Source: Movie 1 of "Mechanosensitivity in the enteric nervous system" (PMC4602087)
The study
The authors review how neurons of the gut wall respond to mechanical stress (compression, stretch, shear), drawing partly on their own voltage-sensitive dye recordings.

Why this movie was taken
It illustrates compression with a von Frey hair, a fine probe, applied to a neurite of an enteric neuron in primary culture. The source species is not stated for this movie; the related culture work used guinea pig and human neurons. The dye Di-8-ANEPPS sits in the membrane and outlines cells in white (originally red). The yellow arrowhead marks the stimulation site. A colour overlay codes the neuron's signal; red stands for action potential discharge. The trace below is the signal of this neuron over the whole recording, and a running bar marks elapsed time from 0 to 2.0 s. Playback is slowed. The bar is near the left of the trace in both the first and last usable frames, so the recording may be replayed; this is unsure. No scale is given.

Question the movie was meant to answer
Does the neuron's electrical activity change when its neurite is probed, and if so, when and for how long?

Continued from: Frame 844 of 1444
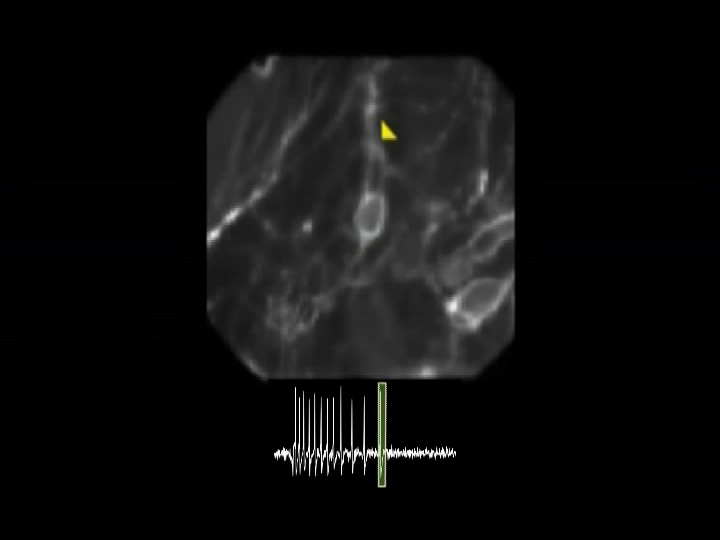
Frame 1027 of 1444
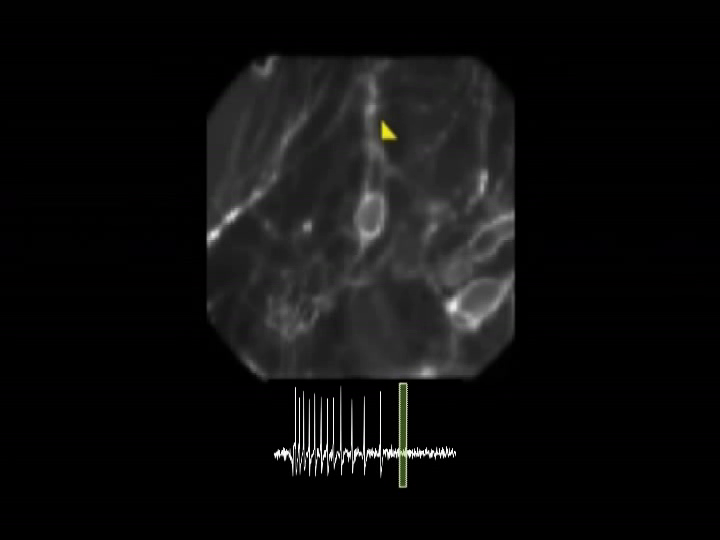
The neuron has stopped firing: about 225 ms have passed since its twelfth spike if the trace spans 2.0 s, longer than any gap within the burst. A gap continuing the earlier lengthening might have reached roughly 220 to 250 ms, so the silence alone only begins to show a true end. Net drive has probably fallen below threshold.

After the last spike the trace undershoots briefly and returns to its usual noisy baseline, with no lasting hyperpolarization visible, though filtering could hide one. If the downward deflection before the first spike marked the probe's arrival, its release might leave a similar shift. None is obvious. In related cultures, retracting the probe evoked spikes again (PMC4569744), and none occur here. Both hint at adaptation under maintained compression, but a slow release could go unseen.

Lone spots flashed on the neurite about 150 and 165 ms into the silence, and another on the opposite process near its end, and no spike followed. They may be noise or subthreshold depolarization, and they further weaken my reading of the spot before the twelfth spike. Neighbouring cells stay unmarked.

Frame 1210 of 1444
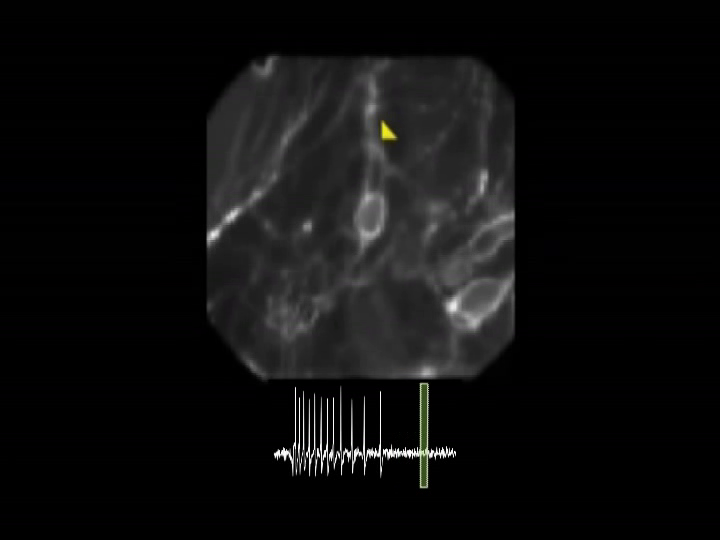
The neuron stays silent, now about 450 ms after its last spike if the trace spans 2.0 s, about two and a half times the longest gap within the burst. This confirms that firing has ended rather than slowed further, and it argues against lasting self-sustained activity. The membrane is probably held near rest by its resting potassium conductance, with any remaining mechanically gated current too small to reach threshold.

The soma carries no overlay. Lone spots still flash, twice at one edge of the neurite and once at the end of the side projection, and no spike follows any of them. Spots that continue at scattered sites long after firing has ended are probably display noise, although a small local depolarization cannot be excluded.

The trace stays at its usual noise level, and no release-related deflection or rebound spike appears, which would fit a neuron that adapted while the probe stayed down. The picture behind the overlay is a still image, so the cell's unchanged outline cannot show whether compression moved or damaged it. Neighbouring cells stay unmarked.

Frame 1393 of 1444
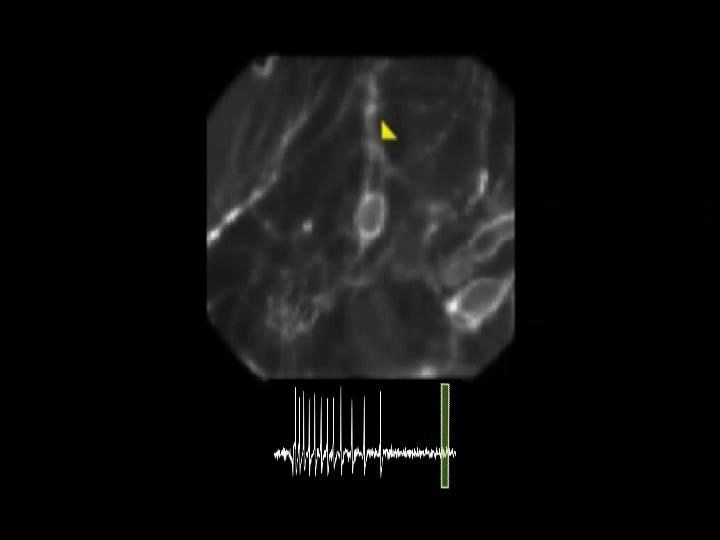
The neuron stays silent, now about 0.67 s after its last spike if the trace spans 2.0 s. One more lone spot flashed at the neurite's edge early in this interval, without a spike, and soma and neurite have carried no overlay since.

The neuron's answer to the probe is thus one burst of twelve spikes over about 0.94 s, slowing from 22 Hz to between 5 and 6 Hz and then stopping, with quiet before and after. That pattern fits a neurite whose compression excites the whole cell while net drive fades. The depolarization was never clearly seen to begin at the probed site; the overlay reaches toward the arrowhead in every spike but never onto it.

In related cultures, neurons that slowed like this but still fired after the first half second of held pressure were called slowly adapting (PMC4569744). This neuron fits that group if the probe stayed down, which the movie does not show. Whether it could respond again is untested here. Neighbouring cells stay unmarked, but the overlay may cover only this neuron.

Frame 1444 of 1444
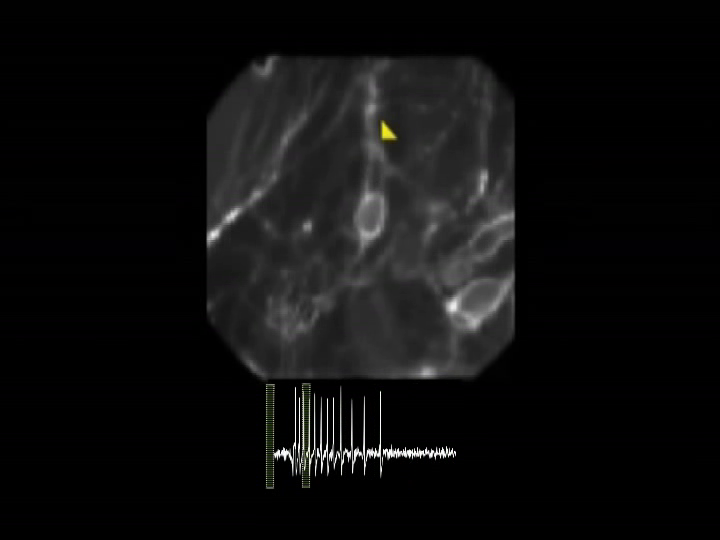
The neuron stays at rest to the end of this recording, silent for just over 0.7 s after its twelfth spike if the trace spans 2.0 s. The soma carries no overlay and the bar crosses only baseline noise, so any depolarizing drive that remains is below threshold.

The neuron has not begun a second burst. In the last few frames the bar appears faintly at two places at once over the same trace, in the final one before the trace and near the third spike, which points to blended frames as the recording restarts. These frames therefore have no single time; the lone neurite spot in one of them, and the unmarked soma in the last, say nothing about a spike. Whether the response can be repeated remains untested.

In other work, enteric neurons that stop firing within the first half second of pressure are called rapidly adapting, and those firing on at a falling rate slowly adapting (PMC4569744). The rapid type encodes changing deformation (PMC3388088). This burst, outlasting half a second, fits the slow type better if compression was held, but the probe's timing is not shown. Neighbouring cells stay unmarked.

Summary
Enteric neurons can act as mechanosensors. Pressing a neurite probably opens mechanically gated cation channels, and enough depolarization opens sodium channels and triggers action potentials. Assuming the trace spans 2.0 s, this neuron was quiet for about 0.2 s, then fired twelve action potentials between roughly 0.23 and 1.17 s. Each spike on the trace appeared once in the cell, as a signal on the soma and its processes lasting only a few milliseconds. The neuron fired at about 22 Hz for three spikes, held near 15 Hz to the eighth, then slowed to between 5 and 6 Hz and stayed silent for the remaining 0.8 s or so. Late spikes still filled most of the soma and entered processes on both sides, and the last was nearly as tall as the first. Net drive to threshold therefore probably faded while the spike machinery kept working. Falling mechanically gated current, growing potassium current or probe release could each explain this. The signal was never clearly seen to begin at the probed site, and no neighbour was marked.

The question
The movie answers this largely. Electrical activity clearly changes: the neuron goes from rest (frame 1) through repeated firing (strong somatic signal at all twelve spikes, from just before frame 67 to just before frame 844) to lasting silence (frames 1027 to 1393). The burst lasts about 0.94 s and averages near 13 Hz, close to the 1.08 s and 13.4 Hz medians for probed neurites in related guinea pig cultures (PMC4569744). The last few frames are a replay blend and add no timing. The onset and end of compression are not marked, so the latency is unknown. In that related work the probe stayed down throughout 2 s recordings and its retraction could evoke spikes, so the silent end here suggests adaptation under held pressure, of the type called slowly adapting. With one trial, a short baseline and no control, the movie fits a response to the probe but cannot prove that compression caused it.

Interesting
1. Firing plateaued, then slowed without failing spikes. This could mean a two-stage loss of drive. I am fairly sure of the pattern but unsure of its cause. Recording probe force with voltage, and comparing held compression with injected current before and after potassium channel block, would separate sensor adaptation from changed excitability.

2. For about 20 ms before the first spike, spots appeared continuously on the neurite between probe and soma, while the trace dipped and then rose above baseline. This could be a local receptor depolarization reaching threshold. Confidence is low, since probe movement could look the same and lone spots also flashed later without spikes. Elsewhere, blocking sodium channels between probe and soma stopped spikes reaching the soma (PMC4569744), so neurite origin is plausible. At a conduction velocity of 0.19 m/s reported there, the journey takes under a millisecond. Recording faster than 1 kHz during such a block would test it.

3. Neighbouring cells stayed unmarked throughout. The burst may fail to recruit them, but the overlay may show only this neuron, so my notes cannot settle this. Confidence is low. Extracting every cell's signal, or patching a neighbour during probing, would test it.

